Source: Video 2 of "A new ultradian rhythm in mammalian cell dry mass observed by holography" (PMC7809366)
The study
The authors use label-free, lens-free holographic microscopy inside an incubator to follow the dry mass of many single cultured mammalian cells over days, and test how it changes over time when the cell cycle, circadian clock or protein turnover is disturbed.

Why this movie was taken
It belongs to the cell-cycle tests. Mouse embryonic fibroblasts (C3H/10T1/2 clone 8) on fibronectin-coated glass-bottom dishes were transfected with siRNA against KIF11 (EG5), a treatment used to try to arrest cells in mitosis. Which of the two siRNAs is shown is not stated. There is no fluorescent marker: the single grey panel appears to be the reconstructed phase image, in which brighter means a larger phase shift (denser or thicker material). Very strong phase shifts can cause wrapping artefacts. The printed clock runs from 0 to 2810 min (about 47 h). Scale bar 100 µm.

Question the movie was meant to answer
How do these fibroblasts behave, and do they divide, over about two days of KIF11 siRNA treatment?

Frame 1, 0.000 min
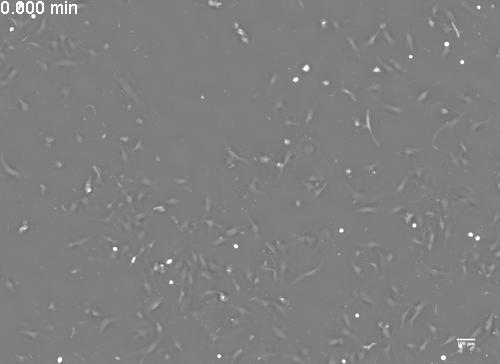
These mouse embryonic fibroblasts crawl on fibronectin, gripping it through integrin adhesions and pulling themselves into flat, elongated shapes with actin and myosin. Contrast comes from phase shift, so a spread cell looks faint, while a cell of similar mass that rounds up stacks its material along the light path and looks bright. Rounding is normally how such a cell enters mitosis: it loosens its adhesions, stiffens its cortex, divides within about an hour, and the daughters respread.

KIF11, a tetrameric kinesin, slides antiparallel microtubules apart to separate the spindle poles. In other cells, its loss leaves a monopolar spindle, the checkpoint stays on, and the cell remains round for hours before dying, slipping out undivided or eventually dividing. The siRNA stops new synthesis only, so existing motor must first turn over, and knockdown probably varies between cells.

At clock zero most cells are in interphase-like shape, spindle or polygonal, with tapering processes, in a sparse, patchy culture with ample room to migrate and divide. Some two dozen compact, very bright round bodies are scattered among them. They could be mitotic, already arrested, poorly attached or dying; one frame cannot separate these. Their duration and fate will: brief rounding with two daughters argues against arrest, prolonged rounding supports it.

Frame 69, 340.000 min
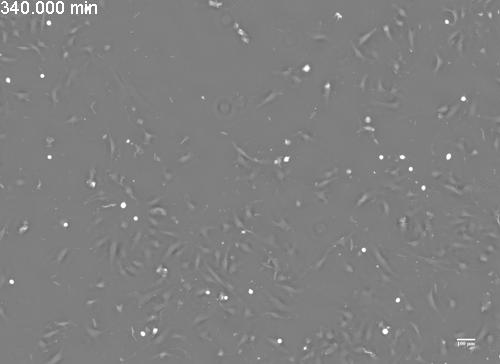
The fibroblasts meet mitosis in two ways here: some divide on time, while many stay rounded for hours. At least eight spread cells condense, lengthen, split into two bodies and respread, dense for only about 10 to 35 min. One right of centre is round by 145 min, two bodies by 160 and two separating pale cells by 195. These probably kept enough KIF11 or took up little siRNA, and they show what cytokinesis looks like here.

Many others stay compact for 2 to 4 h, then typically fade within about 10 to 30 min to one pale disc that flattens. A single product fits slippage, in which the cell leaves mitosis without separating its chromosomes or splitting. One in the crowded region at the right, round by 30 min, instead lengthens at 165 and leaves two pale bodies moving apart by 190, probably a late division. Another near the scale bar stays round from 165 min through the current frame.

Round cells remain at about two dozen because delays are long but finite. A few dense bodies in the upper sparse area barely move and are more likely dead cells or clumps. Spread cells keep migrating.

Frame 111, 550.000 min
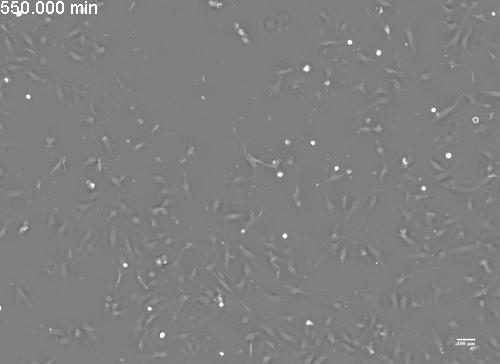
Delayed fibroblasts now leave mitosis faster than new ones round up: round cells peak at about 480 min and fall by about a third by 550. That argues against a permanent block, yet few long waits end in recognisable division. The cell near the scale bar is compact for about 280 min, stretches into a bent rod from about 460 and is a single pale body by 500; flat neighbours already beside it prevent counting daughters. Left of centre, one cell round since 235 bends at 480 and shrinks to one fading body, while its neighbour, round since 310, becomes a pale disc by 530 and flattens. Single products fit slippage; the stretching may be failed cytokinesis.

Other cells still divide promptly. One at the lower left, round by 385, is two pale cells by 410 that have moved apart by 430, and one in the upper left parts into daughters by 430. Residual KIF11 could spare them, as could KIF15, which in other cells becomes essential for a bipolar spindle when KIF11 is impaired (PMC5405935). The ring-shaped cell at the right is probably phase wrapping in a very dense rounded cell.

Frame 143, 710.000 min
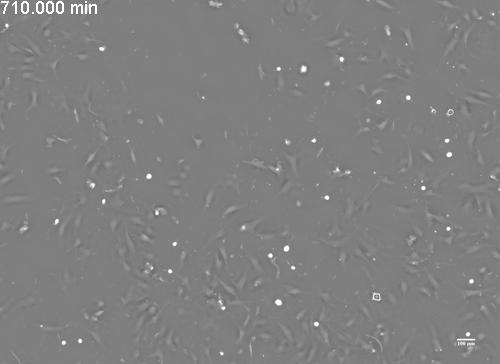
Mitotic entry now outpaces exit, and round cells rise by nearly half between 550 and 710 min, because a wave of entries meets long residence in mitosis. New cells round up in the crowded centre between 655 and 710, and two neighbours at the lower left round within about 25 min of each other, perhaps as sister cells. Others stay round: one at the upper right throughout these 160 min, another in the centre from 565 onward.

Exits from these long waits mostly yield one cell each. At mid-centre two flat cells lie side by side at 575, but they come from two neighbouring round cells, one already a pale disc at 550 and the other fading from 555. They are not daughters, and each single product favours slippage. Another stays round to 605 and is flat by 630. Two adjacent cells right of centre, round until about 685, are ragged by 710, which fits blebbing during exit, slippage or death.

Meanwhile several cells in the crowded lower area divide promptly, rounding, splitting and parting within about 30 min, near 575, 625 and 680.

One right-side cell turns ring-shaped at 685 and solid again at 710, supporting phase wrapping.

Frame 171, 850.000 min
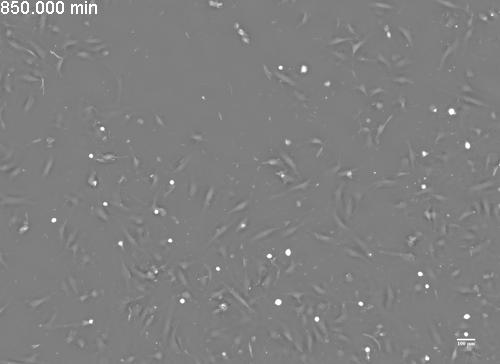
The culture is turning mitotic cells over rather than locking them in arrest: the round population stays near 30, so the earlier rise was not the start of steady accumulation. Two upper-right cells stay dense from 710 min until about 810 and 840, then flatten. The lower-left neighbours, which rounded nearly together, both hold until about 820. Such matched timing would fit sisters that inherited similar residual KIF11, though their kinship is a guess.

A few cells divide on schedule. At the right, one rounds by 795, lengthens at 810, is two bodies at 820 and by 830 two pale cells drifting apart. Another at the lower right, dense by 700, stretches at 730 and leaves two pale cells that separate. The right-side cell round through 805 behaves differently: it fades to a single pale body, and the pair lying nearby at 850 was already present before it exited.

The wrapped ring-shaped cell swells into a pale disc at 780 and flattens by 805, which fits respreading by slippage without cytokinesis. New cells round nearby between 780 and 825. A mid-bottom cell stays round throughout, so the mitotic delay differs between cells.

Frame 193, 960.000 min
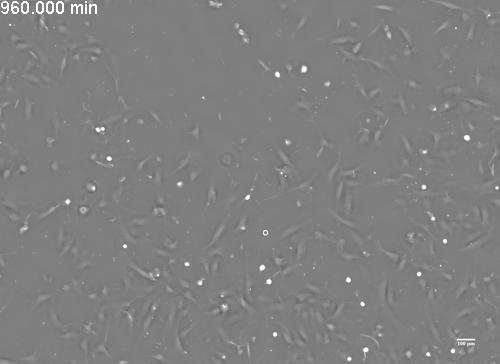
The fibroblasts still leave mitosis about as fast as they enter it, keeping the round population near 30. The mid-bottom cell that had held out turns ragged at 870 min, fades by 885 and is gone by 905. Of the neighbouring pair above it, one turns ragged at 885 and the other by 925. Each fades to a single pale body, so slippage is more likely than completed division.

Prompt division also continues: in the upper left a spread cell condenses and splits in two at 910, its daughters moving apart by 930, and one at the bottom centre splits by 950. By contrast, the two dense touching bodies at the left are not a division. One cell was already round there when another condensed against it at about 920, and both stay dense.

Entry is fast: near the centre, a cell becomes dense between 905 and 925 and ring-shaped by 940, consistent with phase wrapping as it thickens. A spindle-shaped cell in the sparse upper region rounds between 940 and 960. Several right-side cells stay round throughout, at least 110 min.

A faint ringed body drifts through the centre, probably a detached cell out of focus, so some lost round cells may have detached.

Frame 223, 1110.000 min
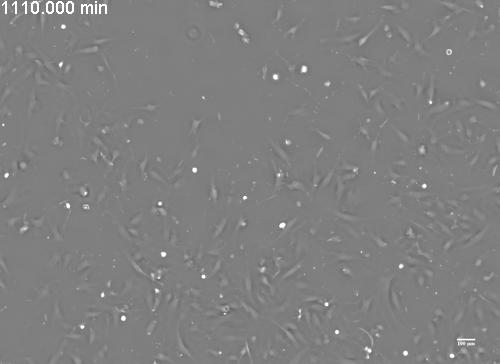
The fibroblasts now leave mitosis slightly faster than they enter it, so round cells fall from about 30 to about 25. Several right-side cells that had held out now go, one by 1085 min and another by 1110. Of two lower-centre neighbours, one is ring-shaped for much of the interval, probably phase wrapping, and pales from about 1065; the other turns lobed at 1085 and pales by 1110. Neither shows clear daughters, so slippage is likely. An upper-right cell lengthens at 1000 to 1010, then breaks into several lobes by 1025 and fades, which looks more like failed or disordered cytokinesis than a clean split.

Prompt divisions cluster here. At least four cells, one left of centre at 1035, one at the lower right at 1030, one at the top right at 1045 and one at the lower left at 1100, condense and split within about half an hour. Two mitotic classes therefore coexist in one culture.

The central cell that rounded by 925 is still dense, at least 185 min later, and new cells round at the lower left and near the centre. At the left, the touching pair go separately, one paling from about 1015 and the other by 1075, confirming two independently rounded cells.

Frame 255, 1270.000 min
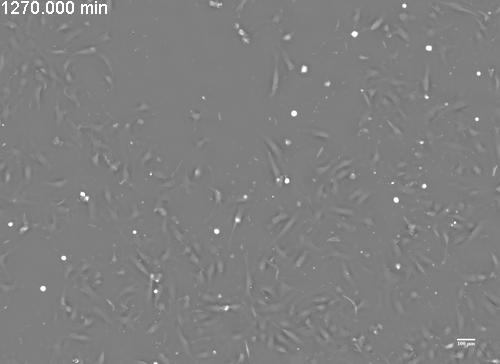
The fibroblasts still clear mitotic cells slightly faster than they replace them, so round cells fall from about 25 to about 20. Deepening KIF11 loss should instead prolong arrest and raise the count, unless fewer cells are entering mitosis.

Long waits mostly end in one flat cell. A cell left of centre, round until about 1225 min, pales into a disc and flattens by 1270. Another near the centre is ring-shaped until about 1190, turns lobed, then pales to a single disc by 1210 and flattens. The lobing was probably blebbing during exit, followed by respreading without cytokinesis. In the sparse upper region a round cell also flattens singly by 1135; its dense neighbour does not exit.

A few cells skip the delay: one in the upper left splits by 1120 and one at the lower left by 1125, each leaving two pale cells that drift apart within about 20 min.

Entry continues: new cells round at lower left by 1215 and 1245, and two in the upper right between 1245 and 1270. A left-side cell becomes a dense two-part body by 1190 but has not respread 80 min later, unlike the prompt dividers, so it is probably not a normal division.

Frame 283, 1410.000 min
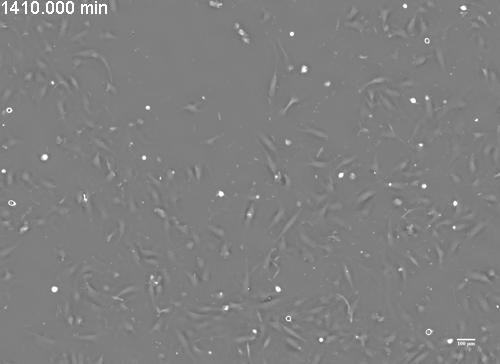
Mitotic entry picks up again in these fibroblasts, and the round population recovers from about 20 to about 25, so the recent fall was not a lasting loss of cycling. At the left, a tailed cell rounds at 1315 min and is ring-shaped from 1340 onward; another is a pale disc at 1365 and dense by 1385. Two more, left of centre and in the upper sparse area, round by 1310 and stay so for at least 100 min.

Several cells exit without division. The lower-left cell that had rounded last interval turns ragged at 1385 and is faint by 1410; its neighbour holds. In the upper sparse area a ring-shaped cell, round for about 170 min, pales by 1365 and visibly respreads as one branched, flat cell by 1410, a clear case resembling slippage. The upper part of the left-side two-part body pales to a disc at 1350 and the rest stays a speckled clump, so no pair of daughters forms. Two other cells, at the lower right by 1330 and the lower left by 1395, still split promptly in two.

More ring-shaped cells now appear, probably phase wrapping in especially thick cells; larger, polyploid cells after slippage are only a guess.

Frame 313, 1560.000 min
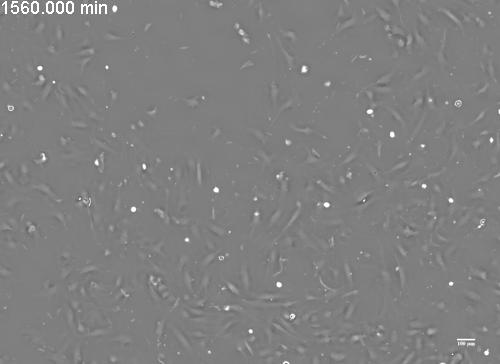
The fibroblasts keep replacing exiting mitotic cells, so the round population stays near 25, again without the build-up a lasting block would give. Several exits fit slippage. The upper sparse cell that rounded by 1310 min stays dense to 1510, then is lost by 1535, and one flat cell lies there by 1560. Another, at the top, pales at 1485 after about 210 min and becomes a single flat cell. A bottom-right cell wavers between ring and solid before turning ragged at 1535 and fading, which could be blebbing during exit, death or disturbed cytokinesis.

A cleaner outcome runs beside these: a bottom-centre cell rounds by 1445, is two touching bodies by 1465, and by 1480 two slender parallel cells that then crawl apart; a right-side cell splits by 1480. Their dense phase lasts well under an hour, so some cells retain a working spindle.

A central cell already round at 1410 is still compact at 1560, and fresh entries include one right of centre at about 1520. At lower centre, a ring-shaped cell becomes two dense touching bodies from 1485 to 1535, but the newer one outlasts the original, favouring a neighbour rounding up. Uneven KIF11 loss probably explains the difference.

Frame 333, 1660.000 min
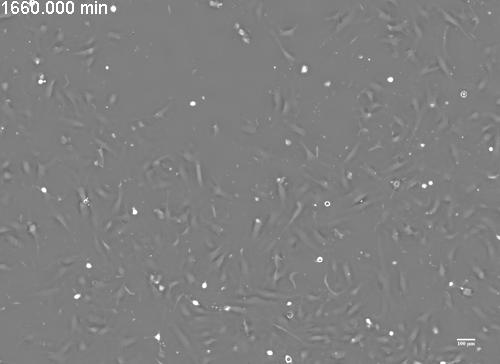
The fibroblasts pass through a brisk round of mitotic exits and entries that roughly cancel, so the round population stays near 25 and the knockdown still looks like an uneven delay.

Exits differ. A compact central cell, round for about 175 min, pales to a disc by 1570 and is one flat cell by 1595, suggesting respreading without cytokinesis. Just below it, a ring-shaped cell becomes solid, then irregular at 1600 and pale at 1605; slender cells bunch there by 1660, but one was already spread beside it, so daughters cannot be counted. Two upper-right cells turn irregular before fading, one by 1625 and the other by 1660, so slippage or disturbed cytokinesis remain open.

True division is plainer elsewhere: a cell left of centre rounds by 1560 and is two bodies at 1575 that move apart, and one at lower centre lengthens and splits by 1590.

Entry is quick. The flat cell in the sparse upper region rounds between 1595 and 1610, probably by releasing adhesions and stiffening its cortex, and several more round at lower left by 1660. The cell right of centre that rounded last interval is still dense, turning ring-shaped by 1645.

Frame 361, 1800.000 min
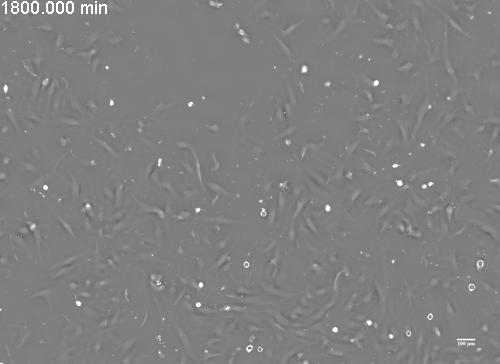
The fibroblasts enter mitosis in a cluster here, and several then linger, so the round population sits between 25 and 30. One elongated central cell rounds between 1685 and 1705 min and is still ring-shaped 95 min later; a cell just below it rounds by 1730, and at the lower right others round by 1705 and 1730, then turn ring-shaped by 1755. The cell right of centre that rounded at about 1520 is still dense after some 280 min, a long delay.

Pale ringed discs have two meanings. One at the right is a spread cell rounding up, dense by 1670. Those at lower centre and upper right were round well before, since about 1540 and 1505, so their changing look is probably phase wrapping. Both leave only around 1720, after roughly 3 h or more, as single pale discs. A cell above the lower-centre one stays round to 1765, then leaves only a pale patch.

At the lower left two fates contrast: one cell rounds by 1735, is two bodies at 1760 and has two respreading daughters by 1785, while a spiky dense body breaks into specks between 1755 and 1800, most likely death.

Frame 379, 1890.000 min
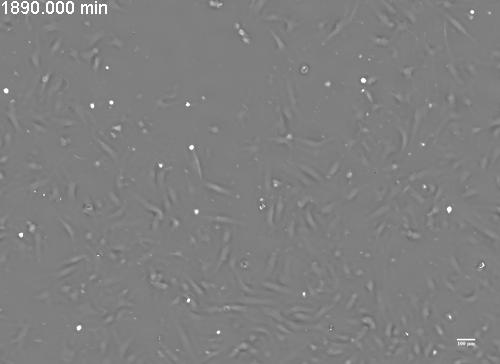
These fibroblasts leave mitosis somewhat faster than they enter it, so the round population slips from about 25 to a little over 20. Everything dims together at 1890, including a dense body that has not changed since the start, so that frame has lost contrast and shows no mass exit.

The cell right of centre that rounded at about 1520 min finally lengthens slightly at 1830 and becomes one pale, flattening body, some 310 min later. At lower right, a ring-shaped cell shows two arcs at 1825 but turns into a single pale disc by 1840; the arcs were phase wrapping, not daughters. At the right, one of two adjacent round bodies fades from 1860, while the other, motionless for most of the movie, remains and is probably dead. Another beside them pales to a disc and flattens. Single products after such long waits favour slippage.

Prompt divisions are frequent: several cells, right of lower centre and at the lower left near 1835 and at the lower left again by 1870, round and split into two within about half an hour.

Entry continues: a right-side cell goes from flat to dense between 1800 and 1815, and another rounds in the upper right by 1875.

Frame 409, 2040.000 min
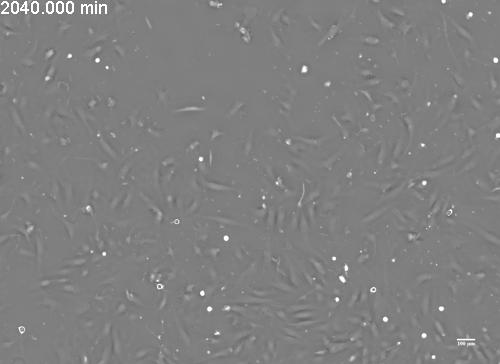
Fibroblasts enter mitosis about as fast as they leave it, holding the round population between 20 and 25, and several of them linger. A central cell rounds by 1915 min and stays compact at least 125 min. Another left of centre is pale at 1940, dense at 1965 and ring-shaped from 1990, supporting a pale disc as a step in rounding up. The right-side ring-shaped cell that rounded by 1815 is delayed about 220 min.

The most telling exit is above centre. The cell that rounded there at about 1605 is lobed at 1915, dense at 1940 and one long spindle by 1990. It stayed in the rounded state for about 350 min and never split, strong evidence of slippage or at least of mitotic exit without cytokinesis. Two upper-left neighbours leave in turn by 1965 and 2015; the second is two-lobed near 2000 but ends as one faint body.

Other cells avoid the delay: near the scale bar one rounds by 1965, is two bodies at 1980 and two pale cells apart by 2000, and one at lower right splits by 1900. KIF11 loss still looks uneven, with prompt division and hours-long delay side by side.

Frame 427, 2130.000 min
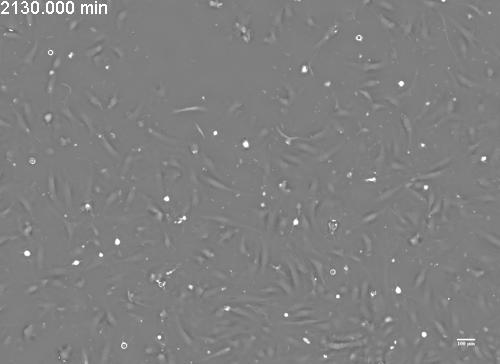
Fibroblasts enter mitosis about as fast as they leave it, so the round population stays near 25 even though individual cells turn over. Rounding is quick: a central spindle-shaped cell shortens and thickens at 2085 min, then is dense by 2100, still trailing a thin tail, probably adhesion left behind as its cortex contracts. Another above centre draws in at 2115 and is dense by 2130.

Exits are just as abrupt after long waits. The central cell that rounded by 1915 holds to about 2065, at least 150 min, then spreads into one star-shaped flat cell by 2090, with no second cell beside it, as slippage would leave. Two lower-centre neighbours fade in turn by 2085 and 2115. A ring-shaped cell left of centre turns solid, lengthens and breaks into a ragged cluster by 2130, suggesting blebbing, failed cytokinesis or death.

A broad cell right of centre develops dense, patterned edges from 2100, perhaps contracting enough to cause phase wrapping; polyploidy after slippage is only a guess. Another right of centre condenses and appears to split in two near 2090, the only likely prompt division found here. The picture remains uneven delay.

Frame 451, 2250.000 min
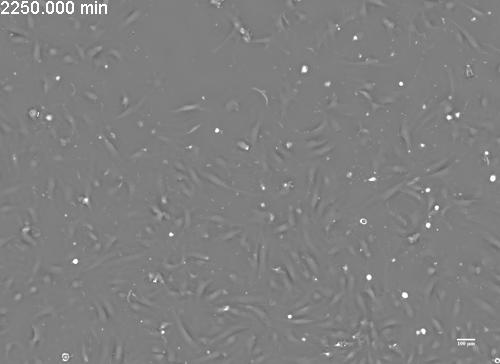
The fibroblasts leave mitosis somewhat faster than they enter it, so the round population falls from about 25 to about 20. One cell right of centre shows entry clearly: spread at 2130 min, it draws into a pale disc by 2150, is dense by 2170 and ring-shaped at 2250. This again fits adhesion loss and cortical contraction, with phase wrapping as the cell thickens.

Its broad, pattern-edged neighbour becomes a tailed ring by 2150 and is lost by 2230; it was probably rounding for mitosis, so the earlier appearance needn't mean polyploidy. The central cell that rounded by 2100 goes in the same interval, after about 120 min, and fades as one body. A lower-right cell is spindle-shaped at 2150, round by 2170 and gone by 2250, a shorter stay, but it too flattens without visible daughters.

Near the scale bar, a cell round since about 2020 pushes out a small bright lobe from 2240. The lobe is much smaller than the body, so blebbing fits better than cytokinesis. A small cell at the lower left splits into two bodies by 2145, a likelier prompt division. Durations this uneven fit variable KIF11 loss.

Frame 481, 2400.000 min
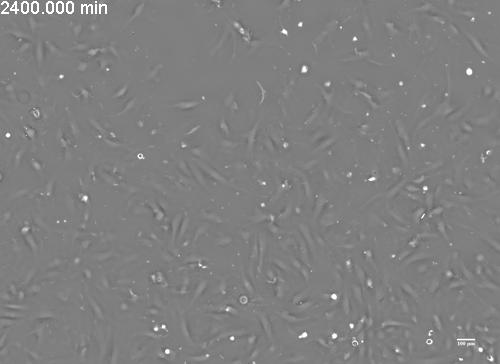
The fibroblasts exchange one set of mitotic cells for another, so the round population stays near 20 while durations still differ widely, as variable KIF11 loss would predict. The ring-shaped cell right of centre, dense since about 2170 min, pales by 2260 and flattens as one cell. At the right, two of three dense neighbours hold to about 2345, then pale and flatten; the third has sat there unchanged since early in the movie and is more likely dead than arrested. A lower-right cell persists to 2395, and another that rounded by 2275 is still compact.

Prompt division is well represented. Left of centre a cell is two bodies at 2255 and two separate cells by 2290; a lower-left cell rounds by 2300 and has split by 2320; a right-side one splits near 2330.

Entry continues: an upper-right patterned cell draws into a ring by 2255 and stays round at least 145 min. A left-side pale disc condenses by 2300, then turns ragged by 2400. Two neighbours in the upper area round together after 2375, perhaps sisters.

Near the scale bar, the lobed cell is one dense body again and lasts to 2400, about 6 h in all. A neighbour rounds into a ring against it by 2390, so the pair is not a division.

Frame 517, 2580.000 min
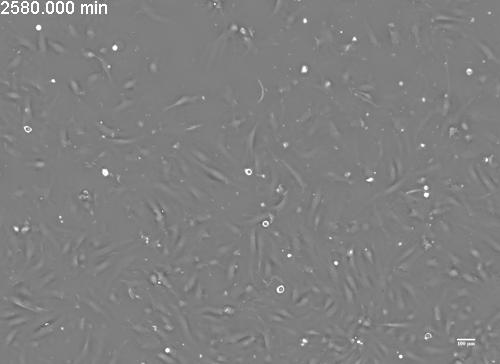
The fibroblasts leave mitosis somewhat faster than they enter it, so the round population slips from about 20 to about 15, without accumulation some 43 h into the movie. Exits concentrate at the lower right, where several round cells are lost between 2430 and 2580 min; one there holds at least 120 min before paling.

Entry remains brisk. A central cell rounds by 2460 and stays round for 120 min. One below it rounds by 2490, beside a wavy thread that has lain there since the start, and another above is ring-shaped by 2550. The lower-centre cell, first a pale disc, is ring-shaped through 2500 and pales to one disc by 2530, over 2 h in all. A right-side ring-shaped cell also turns solid at 2545, then a single pale disc. Both look like slippage. Prompt division persists in a cell left of lower centre, split in two at 2435, and one at the left edge, split at 2450.

Near the old dense body at the right, a spread cell rounds by 2500, making two; this is a neighbour, not division. The cell near the scale bar flattens alone by 2420. The upper-right cell, round since 2255, is now smaller and paler but has not spread, perhaps dying.

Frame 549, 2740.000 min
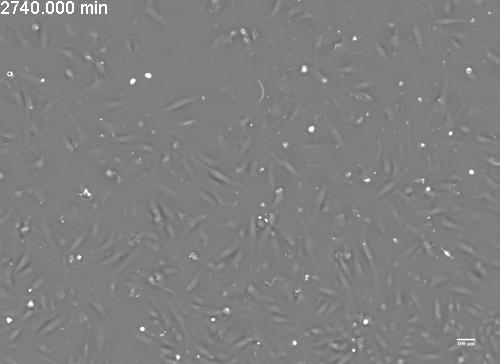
The fibroblasts exchange one set of mitotic cells for another: a burst of entries lifts the round population from about 15 to about 20 near 2660 min, and exits then bring it down a little, so even almost 46 h in there is no lasting pile-up. Delays remain long: the central cell that rounded by 2460 lasts to about 2660, at least 190 min, then pales by 2685 and flattens without daughters. The ring-shaped cell below it holds to 2685 and leaves a ragged cluster, while a neighbour that rounds against it by 2635 is lost within about 60 min; blebbing, slippage or death could explain both.

One cell right of lower centre shows the other outcome: it condenses by 2595, is two bodies at 2605 and two slender cells moving apart by 2635. Some cells therefore still build a working bipolar spindle this late.

Entry continues: a cell right of centre rounds between 2715 and 2740, and others in the sparse upper area and near the bottom, round by 2605, still hold. At the right, the cell that had rounded against the older dense body goes by 2685, after about 175 min, and the older body remains. The upper-right shrunken cell is still round, nearly 8 h after it rounded.

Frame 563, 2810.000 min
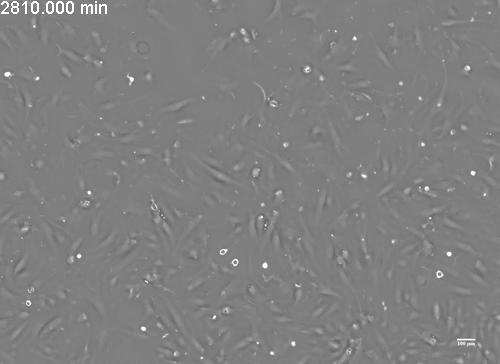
The fibroblasts are still entering mitosis at about 47 h, and exits roughly match, so the round population ends between 15 and 20. Entry is quick and locally clustered: two lower-centre neighbours go from flat to patterned by 2785 min and ring-shaped by 2800, while a cell beside them condenses over the same 15 min. Adhesion release and cortical contraction fit this speed; the matched pair could be sisters. A right-side cell also becomes ring-shaped by 2800.

One cell right of lower centre divides promptly, becoming two bodies by 2750 and two pale cells apart by 2790. The long-delayed cells do not: the central dense cell holds to 2785 and pales by 2800, as does the ring-shaped cell left of centre, neither with clear daughters. In the sparse upper area, one of two round neighbours pales by 2785 and the other is bent and ragged by 2800, so slippage, death or disturbed division remain open. The upper-right cell has stayed round, though shrunken, for over 9 h.

Overall, the movie supports two coexisting outcomes, prompt division and an hours-long delay that usually ends without division. Uneven KIF11 loss probably separates them, but no marker or control shows this directly.

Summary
These C3H/10T1/2 fibroblasts crawl while spread and contract into dense, round bodies to enter mitosis. KIF11 normally pushes spindle poles apart; in other cells its loss keeps the spindle checkpoint on and the cell round.

Two mitotic outcomes run side by side for 47 h. In at least 45 cells, from 50 to 2745 min, a spread cell condenses, lengthens and splits into two bodies that part and respread; the dense phase lasts roughly 10 to 35 min. Far more cells, well over 200, stay round for hours: typically about 200 min early and about 150 min late, with extremes of about 310 min (rounded by 1520), 350 min (rounded by 1605) and about 6 h (near the scale bar, from 2020). Most then fade, often within about 20 min, to one pale disc that flattens into one cell, as slippage would leave. A few stretch, break into lobes, shrink or fragment. Round cells fluctuate with waves of entry, roughly between 15 and 30, without lasting accumulation. Spread cells increase only modestly, by about a fifth, most clearly in the sparse upper area.

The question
The fibroblasts stay motile and keep entering mitosis to the end. Some divide normally: clear cases are at 160, 820, 1470, 1760, 1980, 2255 and 2600 min. Most rounded cells are instead delayed for about 2 to 4 h and usually leave without visible daughters, as in the single cells formed by 1410 and 1990. Several apparent pairs, at 575, 960 and 2400, were neighbours that rounded separately. So the treatment looks like a strong but finite delay in most cells, not a lasting block. The paper's other movie, of different-looking cells under a treatment unknown to me, shows what accumulation looks like: round bodies come to dominate the field. Without a control siRNA or chromatin marker here, KIF11's role and slippage itself remain inferences.

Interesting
First, why two classes? Prompt dividers may have taken up little siRNA, or KIF15 may rescue them; KIF15 can replace KIF11 in other cells (PMC5405935). Delayed cells could have deep KIF11 loss and simply slip after a few hours, so finite delay need not mean residual motor. Confidence is high for the two classes, low for the cause. Single-cell KIF11 staining after tracking would test it.

Second, delayed cells look larger with time: their dense area grows by about half and ring shapes go from absent to common, while prompt dividers and a permanent dense body do not grow. That fits polyploid cells re-entering mitosis after slippage, as KIF11 inhibition produces in HeLa cells (PMC9747790). Confidence is moderate. Unwrapped dry mass and DNA content at each entry would test it.

Third, delays shorten while entry does not clearly slow. Slipped cells may keep cycling with a weaker checkpoint, or knockdown may fade. Confidence is low to moderate, since ring shapes complicate timing. Lineage tracking through successive mitoses, with a KIF11 time course, would separate these.

